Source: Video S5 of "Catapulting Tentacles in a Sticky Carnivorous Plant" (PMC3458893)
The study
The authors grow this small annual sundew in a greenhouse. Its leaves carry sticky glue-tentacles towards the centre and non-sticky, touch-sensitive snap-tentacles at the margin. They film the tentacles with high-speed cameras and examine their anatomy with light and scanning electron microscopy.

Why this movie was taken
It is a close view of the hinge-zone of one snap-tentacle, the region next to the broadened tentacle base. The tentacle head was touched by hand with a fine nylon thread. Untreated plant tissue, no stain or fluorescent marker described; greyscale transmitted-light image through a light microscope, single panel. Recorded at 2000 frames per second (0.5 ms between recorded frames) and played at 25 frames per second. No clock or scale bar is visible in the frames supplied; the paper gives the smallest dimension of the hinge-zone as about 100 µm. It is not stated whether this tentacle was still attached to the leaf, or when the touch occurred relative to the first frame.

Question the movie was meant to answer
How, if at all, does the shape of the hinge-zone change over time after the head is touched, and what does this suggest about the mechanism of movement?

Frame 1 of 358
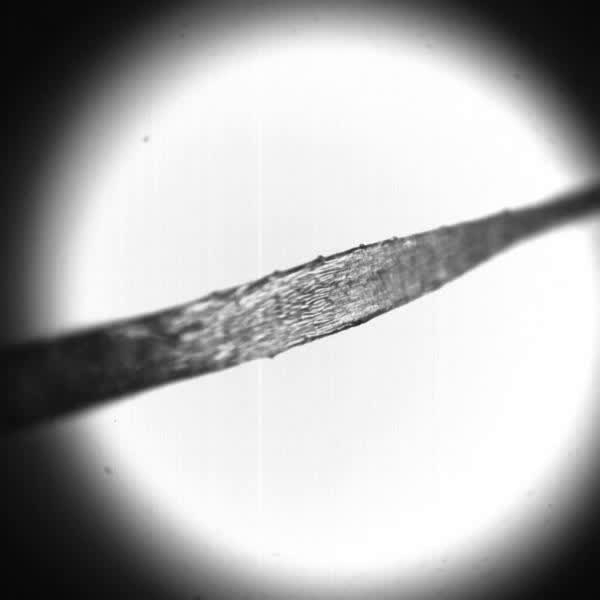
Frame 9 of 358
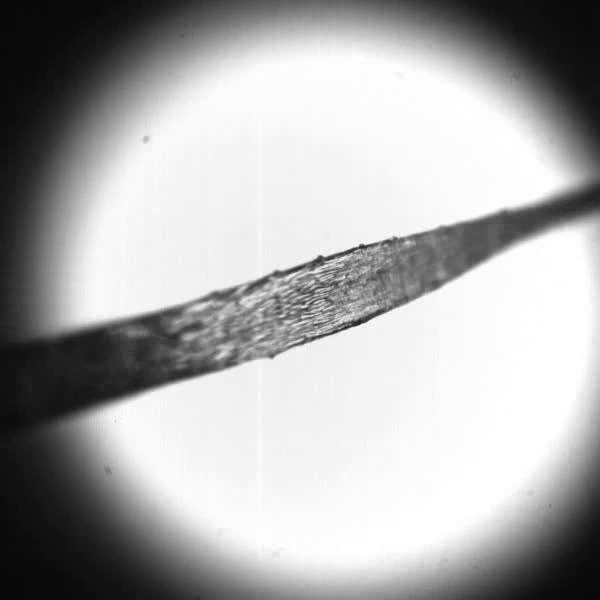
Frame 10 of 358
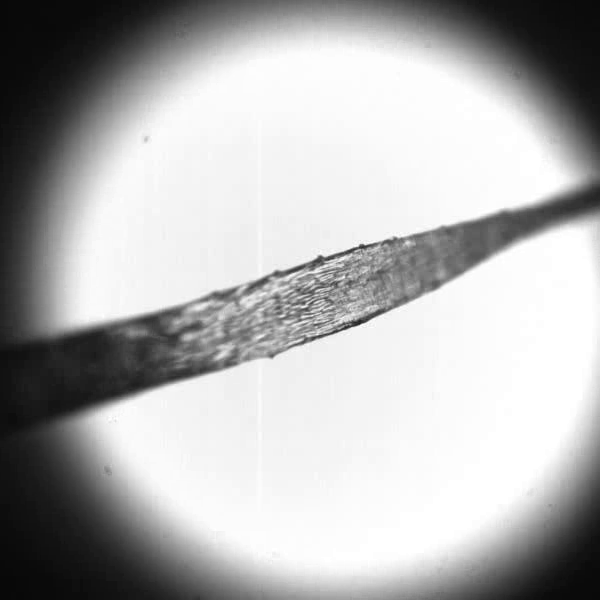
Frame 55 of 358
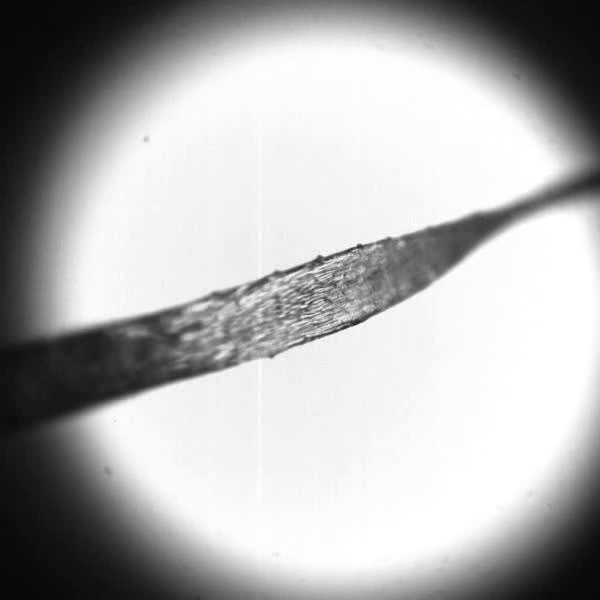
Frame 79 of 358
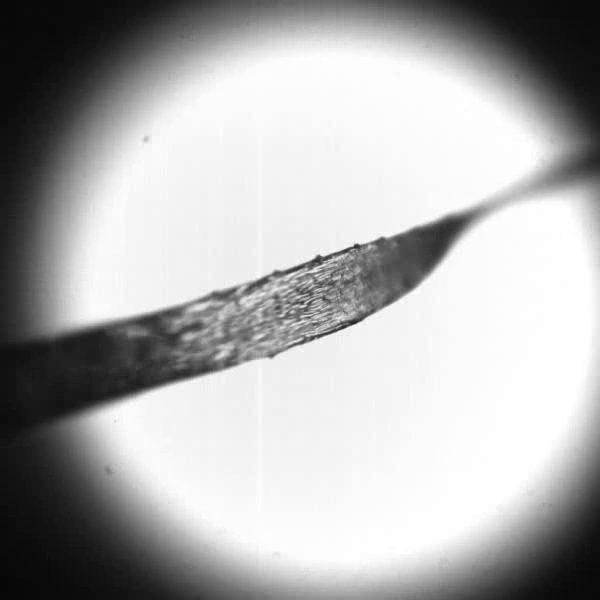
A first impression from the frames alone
The hinge folds through a continuous series of shapes, with no snap, crease or recoil. Seen: the hinge goes from nearly straight (frame 1), through a steepening shoulder (frames 72-103), an end-on stub (113-143) and a hook (154-187), to a folded-back arm (205-358). Every sampled shape is intermediate between its neighbours, and the single steps inspected (187-188, 276-277, 349-350) show no jump. Established: a snap-buckling structure normally has a slow phase, then an abrupt one, often with ringing. Inference: a growing length difference between the two faces, probably from water movement, suits this better than one whole-hinge instability. Gradual release of stored wall strain would look the same, and the view lies nearly along the bending direction.

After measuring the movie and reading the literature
Sundew catapult hinge bends smoothly, without a snap
In the two high-speed films where it can be measured, a sundew's catapult tentacle folds over in one smooth movement with no large jump or rebound, as its discoverers already reported; what drives the movement was not tested.

A snap-tentacle of Drosera glanduligera throws prey by bending at a hinge near its base. Does that hinge snap through, like an adult flytrap lobe, or simply bend? The tests of cause, turgor, water transport and wall strain, cannot be run on these movies, so the mechanism stays untested.

What is seen is one-way, progressive bending in 2 of 2 tentacles measured, one per view. In the close-up, the fold's edge reverses by no more than 0.34 px on 7 of 7 usable lines and never covers more than 13% of its travel in 5 ms. Added ringing of 1 px was recovered, 0.5 px was not. One line shows a 5 px excess step at frame 48; the image and a second outline measure show no such jump. Small jumps remain possible. The first reader's evidence was weak: 3 of 3 inspected pairs contain a flicker frame.

The side view the first reader wanted exists as Video S4. Stalk angle climbs smoothly to 3.3 degrees per ms near 57 ms, then slows without rebound. Two details go the other way: a 1.2 degree step at frame 94, where the tentacle passes a stationary one, and a second, mild rise in speed on the inner trace. The slow start and fast middle show that slow-then-fast alone does not identify buckling.

'No crease' cannot be settled at cell scale. Hinge striations become less regular as the fold proceeds, more than axial squeezing explains. But the stripes also rotate by 17 degrees, 2 of 8 base patches show a rise as well as 5 of 6 hinge patches, and coherence falls only modestly. Wrinkling is possible; tilt and optics are likelier.

As to mechanism, a growing length difference between the faces fits the shape. Water movement is plausible because the paper's 16 ms poroelastic time is shorter than its 75 ms motion, but prestress release would look the same.

The main finding is in the source paper: the authors use this movie to report no sudden curvature inversion, call the motion smooth, and propose both hydraulic scenarios. Fig. 3 and Fig. S1 plot the S4 kinematics; Fig. 2 shows fractured epidermal cells afterwards; Fig. 1 shows habit only. A review repeats the hydraulic classification, and flytrap seedlings are a parallel. What is left is a numerical limit on jump and recoil, and an unproven texture change in one tentacle. The score is low.

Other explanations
1. Gradual release of stored wall strain after inner-face turgor loss: about 35% as main driver. Same outline predicted; the paper's scenario 2. Not separable here.
2. Snap-through heavily damped by tissue water: about 12%. For: S4 has a slow start and fast middle (0.1 deg/ms at 17.5 ms, 3.3 at 57 ms) and a second speed rise on the inner circle. Against: onset is gradual, and the authors report no curvature inversion, which I could not measure.
3. Small or sub-frame jumps below my limits (about 2 px in S5, about 1 deg in S4, under 0.5 ms): not excluded.
4. A large jump hidden along the S5 line of sight: about 3%; no comparable jump in S4, though a different tentacle.
5. Smoothness made by repeated or interpolated frames: under 3%; no duplicates, tissue position kept in flicker frames.
6. Texture change from tilt, stripe rotation or light path instead of wrinkling: about 65%. For: 17 degree rotation, 2 of 8 base patches rise, modest coherence loss. Against: more than the axial squeeze explains, axial detail rises in 6 of 6 patches.

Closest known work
PMC3458893 (source, opened) is the nearest: same movie, same conclusion. Left as new: only the numerical limits on jump and recoil, plus an unproven texture time course.
PMC8150269 (passages opened): cites D. glanduligera as hydraulically actuated, 75 against 16 ms; no new hinge imaging.
PMC4902084 (passages opened): Venus flytrap seedlings close very continuously without curvature inversion while adults snap-buckle; same contrast, different trap.
PMC9740574 (passages opened): snap-tentacles of two other sundews move over about 20 and 62 s; restates the hydraulic hypothesis; no high-speed hinge shape.
PMC9353449 (only the abstract passage came back): smooth versus snap reopening in Dionaea.
PMC6309734 (abstract opening only, not opened): Marantaceae style, too fast for turgor alone.

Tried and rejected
Silhouette extreme points switched between objects. An outline line at +20 px gave no values; the +14 px line moved only 3 px. S4 circle traces at 75 and 100 px are broken by stationary heads and were trimmed. Mean frame difference as jump detector is dominated by flicker frames. Late time constant of 59-80 ms is a projected distance that varies with line and window, so it is not used as evidence for water flow. My first, stronger wrinkling claim was lowered after the patch, rotation and local-coherence tests. The 4.95 px step at frame 48 was checked by eye and by a second outline measure and not kept as a jump.

